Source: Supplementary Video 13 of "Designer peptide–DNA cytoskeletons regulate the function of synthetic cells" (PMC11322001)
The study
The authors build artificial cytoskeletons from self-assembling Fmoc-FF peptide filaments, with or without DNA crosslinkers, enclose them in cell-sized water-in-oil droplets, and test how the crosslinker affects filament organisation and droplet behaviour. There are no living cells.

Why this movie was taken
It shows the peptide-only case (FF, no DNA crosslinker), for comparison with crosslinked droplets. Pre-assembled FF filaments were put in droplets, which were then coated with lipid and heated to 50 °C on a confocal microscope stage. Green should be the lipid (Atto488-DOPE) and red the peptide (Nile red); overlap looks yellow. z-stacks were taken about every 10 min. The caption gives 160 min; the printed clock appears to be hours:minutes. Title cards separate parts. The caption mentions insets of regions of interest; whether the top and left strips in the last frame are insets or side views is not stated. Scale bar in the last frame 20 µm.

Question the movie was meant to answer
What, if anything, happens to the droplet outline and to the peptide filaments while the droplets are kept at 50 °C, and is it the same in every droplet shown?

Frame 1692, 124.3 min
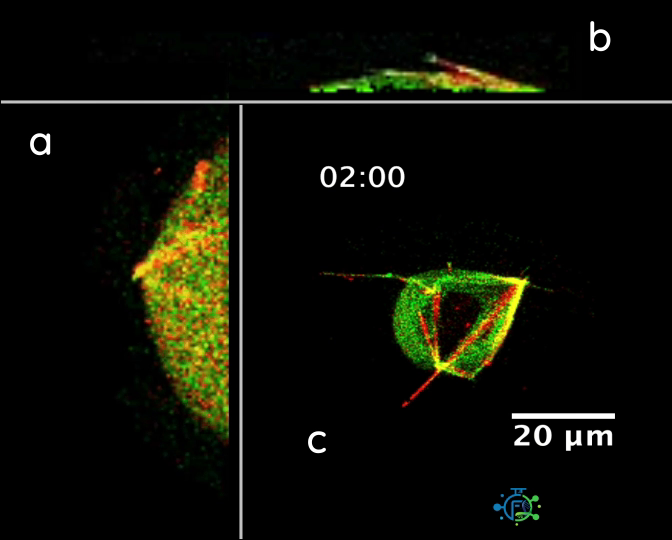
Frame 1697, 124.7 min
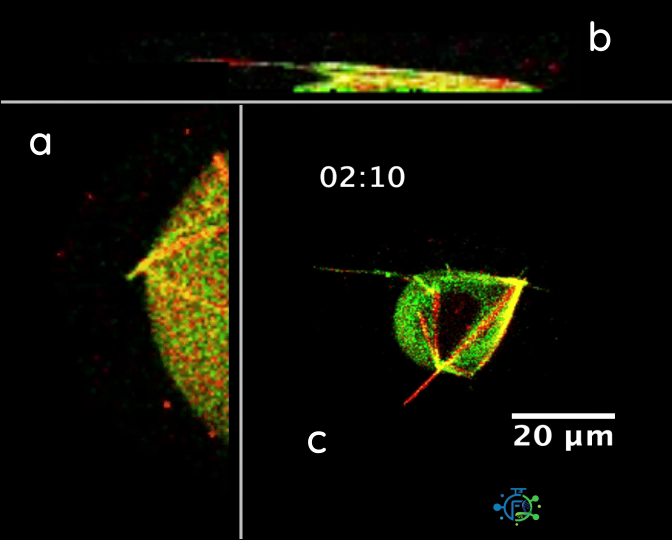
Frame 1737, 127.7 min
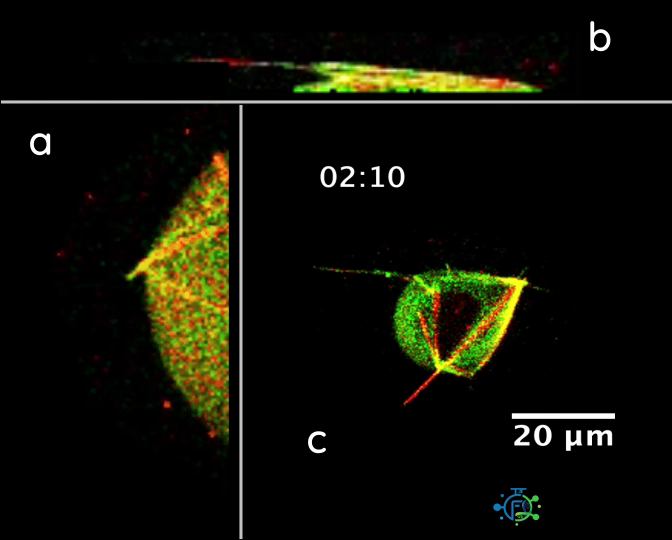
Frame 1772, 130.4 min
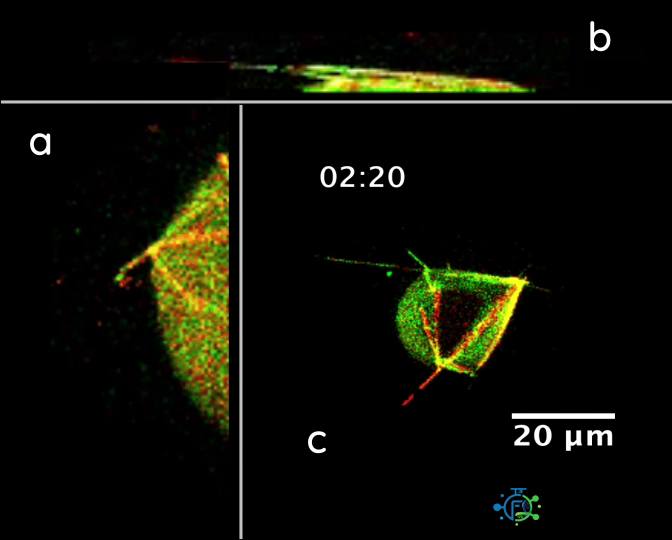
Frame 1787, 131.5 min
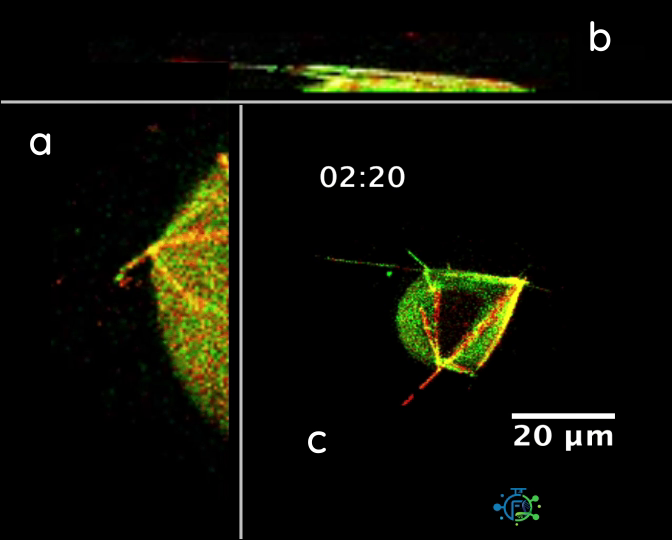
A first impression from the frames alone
Spikes pivot at their bases, and spikes on opposite sides of a turn in opposite senses. Seen: the inset spike points one way at 02:20, the other way at 02:30 from a Y-shaped base, and lies almost along the flank at 02:40. In Part I the spikes on the far side also change direction between 02:30 and 02:40, but in the opposite sense. Rigid rotation in the image plane cannot give this. Inference: a fluid interface may act as a soft hinge. Droplet tipping, oil flow or capillary pull toward the surface are alternatives, and spike identity across 10 min is uncertain.

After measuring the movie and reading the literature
One droplet spike swings as a straight rod
In one heated oil-surrounded water droplet, peptide spikes do change direction between 10-minute images, but one of its four spikes lines up at all four times measured with a bundle inside the droplet, as if a single straight rod were turning as a whole rather than bending at a soft hinge; the other spikes and the cause remain undecided.

What cannot be tested comes first: the movie gives flat projections every 10 minutes, with no flow tracer. Depth, spike identity between images and the turning force stay unknown. Everything below concerns one droplet.

The first reader saw spikes on droplet a turn in opposite senses on opposite sides, and suggested that the fluid surface acts as a soft hinge. The changes of direction are real. From 2:30 to 2:40 the left spike goes from 161° to 90°, clockwise, while the long spike on the other side goes from -1° to 70° and its neighbour from 55° to 80°, counter-clockwise. In droplet c one spike stays within 0.4° of 45° for an hour, so this is not fitting noise or a turning stage.

The hinge is not supported. In one of four spikes, at four of four times from 2:10, the spike is in line with a bundle inside the droplet outline, within about 6° and 2 px, with total length 79–84 px. The outside part grows from 25 to 40 px while the exit point moves from 1° to 40° round the edge. The simplest reading is a stiff rod, partly out, turning as a unit. Random lines rarely match as well (0.6–4.5%).

Several measurements speak against extending this. The long spike has an inner continuation at none of five times, and the left spike none at 2:30. Over all spike-times the count is 8 of 14. A swapped-time control picks the right time in three of four cases. A stub at 1:50 does not lie on the inner bundle, and at 2:00 that bundle is at 5° with no spike on its line, so the rod cannot be traced earlier. The left spike may be different bundles in turn, and the long spike's colour balance changes.

Rotation of the whole droplet is disfavoured, since its dark centre does not turn and the two right spikes turn by different amounts, but a 3D version is not excluded. Local oil flow is possible and untested.

Two cautions: the surroundings are blacked out by a mask redrawn between times, and Supplementary Fig. 42 shows the right spike as a zigzag at 120 min, suggesting motion within one stack.

The source paper reports that fibres protrude and release bending energy, and prints this droplet at 120 and 160 min without remarking on direction. Searches found nothing closer. The remaining novelty is one rod in one droplet: modest interest.

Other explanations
1) Soft hinge or point attachment at the interface: against it, the upper-right spike and inner bundle stay in line while turning about 40°. For it, the long spike has no collinear inner continuation at 0 of 5 times, nor the left spike at 2:30. About 25% for those spikes; not shown. 2) One rigid rotation or tipping of droplet plus spikes: the first reader's argument excludes only in-plane rotation. Against it, the dark centre does not turn and the two right spikes turn by 71° and 25°; with near-minimum rod lengths their 3D angle would be 57–68° at 2:30 but 13–27° at 2:40. For it, with longer assumed rods the ranges overlap, and the red shell texture at that step correlates best at +36° (r=0.30; green is ambiguous). About 15%. 3) Different bundles at successive times: about 40% for the left spike and for the long spike, whose red/green ratio changes 1.44 to 2.38 between 2:30 and 2:40. 4) Local oil flow or droplet motion sweeping all tips toward the image top: fits the sense; droplet c argues against field-wide flow only. Untested, about 30% as the turning force. 5) Chance overlap in projection of the upper-right spike with an inner bundle at another depth: unlikely at four times but not excluded. 6) Motion within a z-stack: the zigzag at 120 min in Supplementary Fig. 42 suggests 10-min steps undersample it. 7) Mask artefact: explains appearance times, not angles.

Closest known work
Nearest, opened: PMC11322001 (source): same droplets, fibre protrusion with release of bending energy. What is left as new is only the orientation record: one spike collinear with an inner bundle and turning with it. PMC7680900 (opened in passages): fascin–actin bundles give filopodia-like protrusions in vesicles; nothing on pivoting in the passages read. PMC8050101 (opened in passages): straight unbound actin bundles and filopodia-like protrusions in deflated vesicles; no swinging rods in passages read. PMC5974351 (opened in passages): protein nanofibrils drive budding of shrinking all-aqueous droplets; no single rods. PMC10157885 (not opened, abstract only): rods at curved fluid interfaces assembled by capillarity. PMC7296148 (not opened, abstract only): lateral drift of filopodia in cells. The searches were limited to titles and abstracts of open papers.

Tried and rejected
Polar cross-correlation of shell texture: best shift within 11° at earlier steps, but at 2:30–2:40 red gives +36° (r=0.30) and green -168° (0.31) against +10° (0.30), so no rotation can be read. Swapped-time control: own-time match wins for 3 of 4 spikes; the 2:10 spike fits the 2:20 bundle better (52.5 v 46.2). 3D rigid-rotation test depends on assumed rod lengths. Video 12's FF panel looks like droplet b of this movie, not an independent repeat. Video 14 (A'): pointed small droplets, no comparable swinging in sampled frames. Video 15: sampled frames mostly at 00:00, so not a real test. No DNA-crosslinked control with free spikes was found.

